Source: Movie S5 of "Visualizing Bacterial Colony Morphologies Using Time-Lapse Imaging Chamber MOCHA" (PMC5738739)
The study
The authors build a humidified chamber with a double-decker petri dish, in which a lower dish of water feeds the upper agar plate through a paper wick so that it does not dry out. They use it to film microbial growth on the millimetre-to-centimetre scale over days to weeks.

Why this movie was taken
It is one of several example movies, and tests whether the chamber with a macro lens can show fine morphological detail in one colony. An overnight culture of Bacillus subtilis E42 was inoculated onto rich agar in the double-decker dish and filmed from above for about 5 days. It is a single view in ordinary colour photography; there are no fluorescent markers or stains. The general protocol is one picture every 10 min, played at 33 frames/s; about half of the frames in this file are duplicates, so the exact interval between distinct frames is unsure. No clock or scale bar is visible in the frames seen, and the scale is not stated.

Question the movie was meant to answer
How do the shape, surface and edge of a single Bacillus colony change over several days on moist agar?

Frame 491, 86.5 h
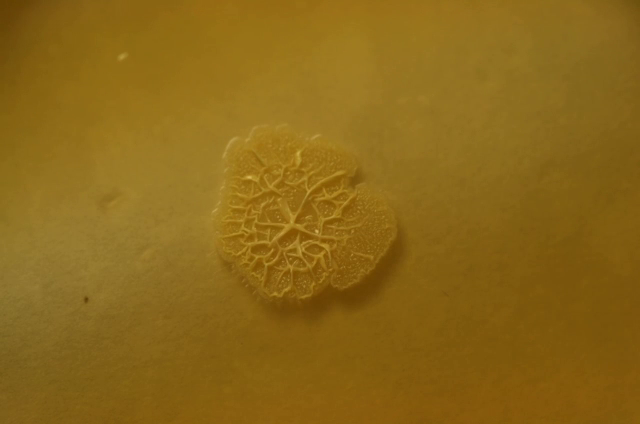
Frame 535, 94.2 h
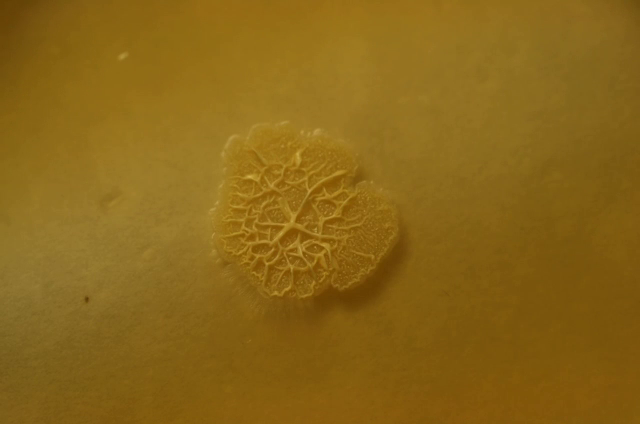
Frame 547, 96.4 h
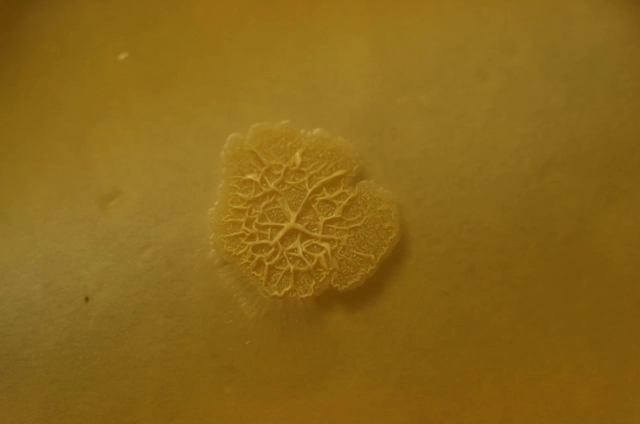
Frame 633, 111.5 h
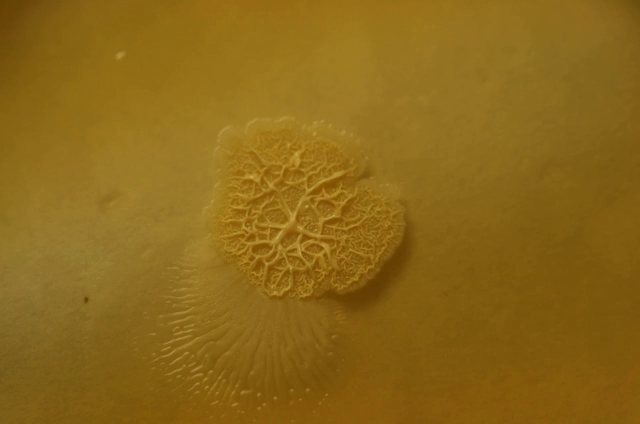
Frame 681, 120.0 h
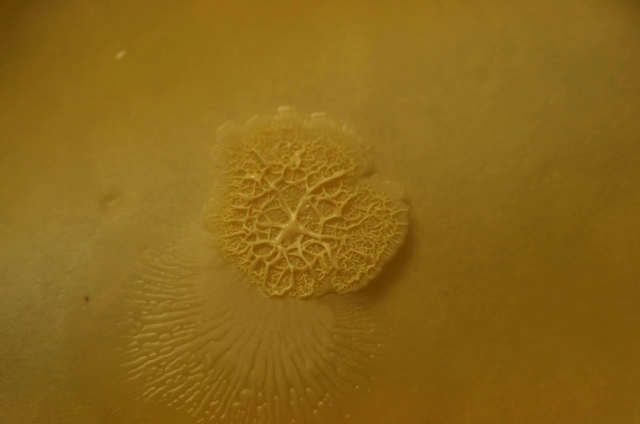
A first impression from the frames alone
After the body has nearly stalled, one margin releases a film, then teeth and beads, then a fan. Seen: the compact rim grows only a few per cent, yet fine teeth appear from about 83 h. A faint film edge lies well ahead of them by 86 to 89 h, isolated beads appear inside the film from about 94 h, and a radial fan follows after about 101 h. Known: in B. subtilis, surfactin can wet agar ahead of collective spreading. Inference: a subpopulation not held by matrix leaves a trapped, starving biofilm days after inoculation, through a liquid layer the colony makes. The long delay and the single starting sector are not explained by the background. A genetic spreading variant, a local breach in the rim or wetter agar are all open.

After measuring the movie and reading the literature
Thin halo precedes a bacterial colony's late outgrowth
In one filmed Bacillus colony, about three and a half days after inoculation, a faint halo spread over the agar from one side ahead of visible growth; bright specks then appeared inside it and a fan of growth later filled it.

What cannot be tested comes first: this is one event in one colony, with no measurement of surfactin, water, flagella or genotype, and the plate's tilt and wick side are unknown. The one test for visible liquid, smoothing of the agar's fine relief, came out negative.

The late fan itself is real, and the authors already name it: a 'sudden outgrowth' near the end of Movie S5, ascribed to altered eDNA release or matrix-poor mutants. What they do not describe is its prelude.

From about 81-83 h, fine teeth appear on the lower-left rim, and within about 2 h a rounded dark zone leaves the colony's shadow. Straight down, its edge goes from 85 to 161 px from the centre between 80.8 and 97.8 h, at 4.3 px/h in the later part, while the bright rim gains only about 10 px. It outruns the rim and has a bright edge on the lit side, so shadow is unlikely. From about 94 h specks appear within it. The 3 of 3 followed drift 1 px/h or less while brightening roughly fourfold, which looks like growth in place from cells that had already travelled (inference). A control sector showed no increase. Radial strands then spread, reaching 191 px at lower left by 119 h.

Corrections to the first reader: teeth and halo start together, not film first; the body keeps growing slowly; upper and right margins bead from about 111 h, so the event is one-sided only at first.

The likeliest mechanism is known biology: colonies hold water, surfactin lowers the surface-tension barrier, and a local breach lets cells stream out through a thin layer (PMC4616241). That work used soft agar and hours; here agar is 1.5% and release takes days. Unchanged relief means the zone is very thin, conformal, or swollen agar.

Why one sector and why so late stay open. A spreading mutant is plausible, since a sequenced B. subtilis outgrowth on LB carried a regulatory mutation (PMC13228054). Later beading elsewhere leans towards a colony-wide change plus local wetness or tilt. Comparison movies are weak: 1 of 4, S2, shows similar rays and beads but is mixed with Serratia; 0 of about ten E42 colonies in S1 show a fan.

Verdict: a confirmed sequence, seen once, adding a prelude to an outgrowth the paper reports. Delayed surfactant-type spreading is the best guess, not a demonstration. Re-streaking fan and rim, and levelled replicate plates, would decide.

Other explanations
Triggers below can combine with the mechanism above, so percentages do not sum to 100.
1) Genetic spreading variant as trigger (about 35%). For: single starting sector, delay, about ten E42 colonies in S1 without it, known outgrowth mutants on LB. Against: teeth begin along a broad arc, and other margins bead about a day later. Needs re-streaking and sequencing.
2) Wetter agar, tilt or wick side as cause of direction (about 30%). For: one-sided, wick-fed plate; gravity directs such flow. Against: beads later appear at upper and right margins. Needs rotated, levelled plates.
3) Shadow of the thickening colony (about 5%). Against: halo moves at 4.3 px/h while the rim barely moves; bright left edge. The first 20-25 px are shadow.
4) Contaminant (about 5%). Strands emerge along the colony rim, but the fan was not typed.
5) The authors' proposal, altered eDNA release weakening the matrix: untestable here; it does not by itself predict a leading halo.

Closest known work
Nearest: PMC4616241 (opened). Same: B. subtilis colonies hold water; local breach of the surface-tension barrier releases streams; surfactin spreads a thin layer. Differs: 0.4-0.7% agar, swarming within hours, no mature wrinkled biofilm. Left as new: the timed halo, teeth, specks, fan sequence from one wrinkled colony on 1.5% agar after 3.5 days.
PMC4403855 (opened): sliding needs surfactin and matrix producers; dendrites then petals without genetic change. Differs: starts at inoculation, other medium.
PMC13228054 (opened): peripheral outgrowths on LB macrocolonies after 48 h; the sequenced 'fluffy' outgrowth had a swrA mutation. Differs: engineered background; no leading halo in passages read.
PMC4672918 (opened): spreading resistant mutants under Streptomyces attack.
PMC5333884 (opened): nutrient-controlled motility shapes fronts.
PMC4613199, PMC6491038: abstracts only.

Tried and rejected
Agar smoothing under the halo, as evidence of a thick liquid layer: not found. A first speck detector on raw brightness mostly picked up fixed agar marks; replaced by detection on differences with a control sector. Automated halo edges at 120-150 degrees jump to the image border or a lighting gradient and are not used. Automated rim radii jump at most angles, for example 101 to 149 to 122 px at -60 degrees, and are not used. At 90.0 h the r=125-145 ring is only -0.4 to -0.5 at 90-105 degrees, so the halo is weak there before about 92 h. S1, S2, S7 and S9 were tried as comparisons; none is a replicate single E42 colony.

